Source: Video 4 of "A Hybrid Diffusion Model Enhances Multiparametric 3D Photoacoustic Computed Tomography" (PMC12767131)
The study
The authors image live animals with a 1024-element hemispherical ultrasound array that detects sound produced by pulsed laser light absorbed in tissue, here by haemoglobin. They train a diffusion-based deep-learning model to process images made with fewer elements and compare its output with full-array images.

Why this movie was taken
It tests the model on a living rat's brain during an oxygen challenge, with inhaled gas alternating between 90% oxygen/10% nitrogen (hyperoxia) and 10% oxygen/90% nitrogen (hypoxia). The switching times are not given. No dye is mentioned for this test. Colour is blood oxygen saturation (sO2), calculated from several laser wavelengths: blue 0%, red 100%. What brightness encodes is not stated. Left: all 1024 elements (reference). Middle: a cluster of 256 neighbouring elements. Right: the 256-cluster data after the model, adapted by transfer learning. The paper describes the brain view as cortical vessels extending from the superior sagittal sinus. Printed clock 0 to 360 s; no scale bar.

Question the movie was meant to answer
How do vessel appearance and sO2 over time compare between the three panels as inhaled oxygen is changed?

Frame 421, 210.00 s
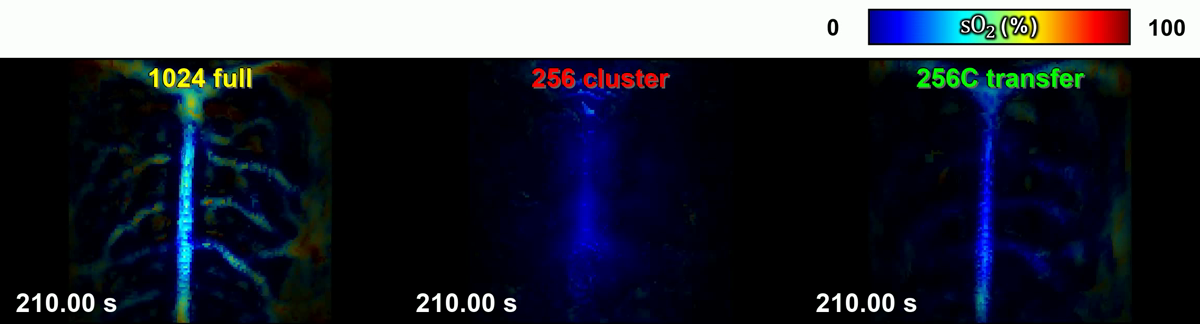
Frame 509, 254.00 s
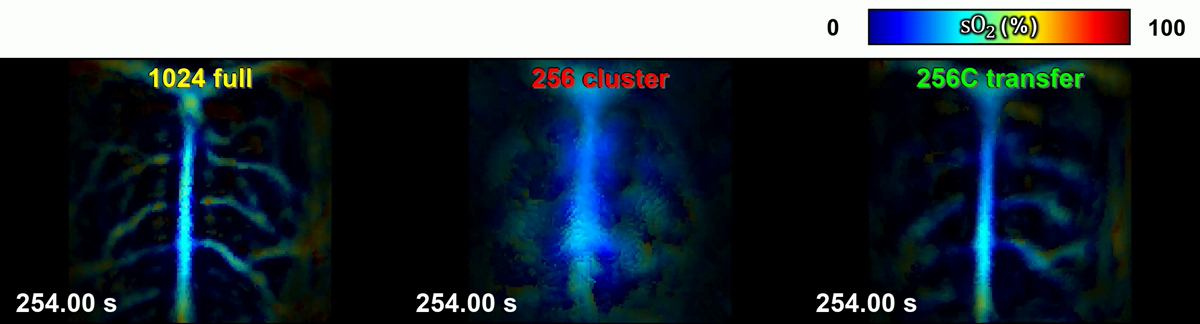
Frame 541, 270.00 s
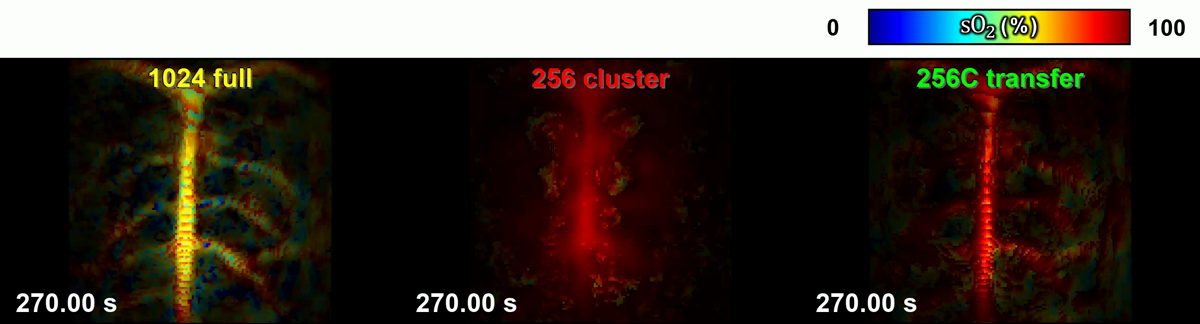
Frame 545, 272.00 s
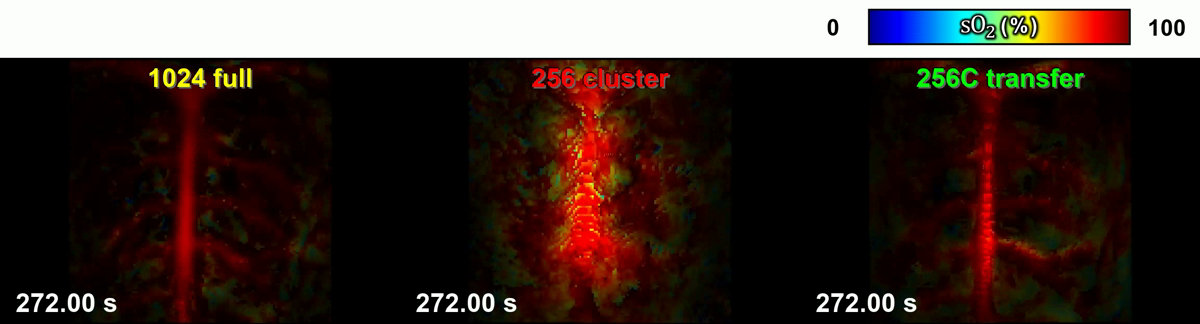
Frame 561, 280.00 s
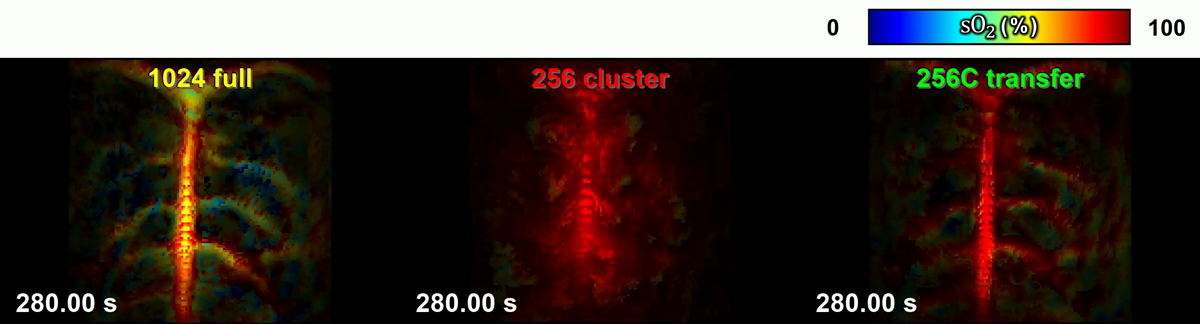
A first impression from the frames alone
Lateral veins appear to reoxygenate before the sinus, reversing their order on the hypoxic plateau. Seen: on the plateau the reference lateral veins read slightly below the sinus (near 20% against about 27%). At 254 s and especially 257 s they read above it, and at 267 s they still look at least as saturated, with the model showing a similar order at 257 s. Established: tributary blood reaches the sinus later, and regions with short transit times recover first. Inference: the crossover may record transit and mixing, with the sinus still carrying older hypoxic blood. Some lateral vessels could also include arteries. A fixed colour bias alone would not easily reverse the order, but single frames can be distorted.

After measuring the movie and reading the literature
Some brain veins reoxygenate about a second early
In one recovery from low oxygen in one rat, three of six side veins on the brain surface turned oxygen-rich about a second before the large midline vein they drain into, one was later and two could not be told apart from it; why this happens was not tested.

What could not be tested comes first: there is one recovery in one animal, no repeated gas switch, no identification of arteries and veins, and no measured flow. A timing difference can be examined here; its cause cannot.

When a rat returns from low to high oxygen, freshly oxygenated blood should appear in cortical veins slightly before it fills the superior sagittal sinus. The first reader saw this as a reversed order between 254 and 267 s. I decoded the reference panel's colours in six lateral veins and along the sinus.

The simple version is not right. Before recovery, the right veins and L3 read just below the sinus, but L1 and L2 already read above it. Every vessel also jumps together between seconds, and in upward-jumping plateau frames R1 and L1 exceed the sinus by 10 to 15 points without any reoxygenation. In the three cleanest recovery frames the order truly reverses in R2 and, slightly, in R3, two of six veins.

Comparing recovery with fall at the same sinus saturation cancels a fixed bias. Three of six veins (R2, L1, L2) are then 5 to 7 points higher during recovery, L3 is about 5 points lower, and R1 and R3 are unresolved; anterior and middle sinus segments stay within a point. These values hold for six frame cut-offs and with any frame left out, and lie outside a held-out null from the fall. A synthetic lead of 1 s gives about 5 points in the same measure, so the leads are about 1 s. Half-time fits agree in sign for those three veins, but that method missed a synthetic 1 s lead. The excess grows away from the sinus in R2, R3 and L2, not in R1.

Upstream blood arriving first would look like this, but so might arteries beside thin veins, unequal regional perfusion, or a spectral bias that differs between fall and recovery. The lag of L3, the absence of an effect in R1, and the disagreement of the 128-element model panel (R2 -3.7) speak against a general rule. Nine clean frames carry the result.

The source paper plots one saturation trace per method and no vein timing; the image of Figure S10 could not be opened. The nearest paper, DL-PACT, describes the same protocol, again without vein timing in the passages read. Tributary-before-sinus arrival is expected physiology. The observation is partly confirmed, in three of six veins; the transit interpretation remains untested.

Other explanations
A. Level-dependent colour or spectral offset plus motion between acquisitions. For: common jitter alters vessel order; laterals have fixed offsets; half-times of R1 and R3 shift in opposite directions in fall and recovery, as a static offset predicts. Against: hysteresis at matched sinus sO2 in R2, L1 and L2 does not depend on the frame cut-off and has another spatial pattern than jitter. A spectral bias that differs between fall and recovery (for example from skin blood) is not excluded. 35%, and certainly part of the effect.
B. Admixture of faster-recovering arteries or scalp vessels in the maximum projection. For: 2 MHz array, strongest in thin distal parts, no vessel identification. Against: no direct test; does not explain the L3 lag. 20%.
C. Regional differences in perfusion on reoxygenation. For: unequal veins, including the lagging L3. Against: no flow data. 12%.
D. Codec or colour mixing. Against: sinus segments and held-out fall near zero. Low, about 3%, not excluded for the dim L1 and L3.

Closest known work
Nearest: PMC9811490 (DL-PACT, opened). Same: group, oxygen challenge gases, rat cortical vessels, sO2 images and time course (750 and 850 nm). Differs: no vein-by-vein timing in the passages read; its Movie S5 and supplement were not available. Left as new: only the vein-specific timing relative to the sinus, in one recovery.
PMC9110749 (opened): mouse cortex, hypoxia and recovery, size of arterial and venous sO2 change; the passages read do not compare tributary and sinus timing.
PMC13334587 (opened): spectral colouring as a source of false sO2 differences; supports rival A.
PMC12245645 (not opened, abstract): sinus sO2 as a measure of collected venous blood, no tributary lead.
That tributaries receive blood before the sinus is established physiology. Seven searches limited to open titles and abstracts found no plot of this crossover.

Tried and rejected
Raw half-time fits over all frames: laterals other than L3 earlier on recovery (-0.7 to -2.0 s) but later on the fall (+0.5 to +2.8 s), not a pure lead; L3 later on both (+1.65 and +0.9 s). Half-time fits as sole evidence: rejected, a synthetic 1 s lead was missed; the hysteresis measure did detect it. Model panels as replication: rejected, because they share raw data, disagree, and their own sinus segments differ (bottom sinus +14.7 and +9.4). Video 1 as replication: same recording. Tissue admixture as source of the lead: background hysteresis +1.3 [-1.2,3.7]. Frames 254 and 267 s as evidence: at 254 s only L1 and L2 stand far above the sinus; at 267 s veins and sinus differ by 0-3 points (L3 -8) near the colour ceiling. A general claim for 'lateral veins': rejected, 3 of 6.

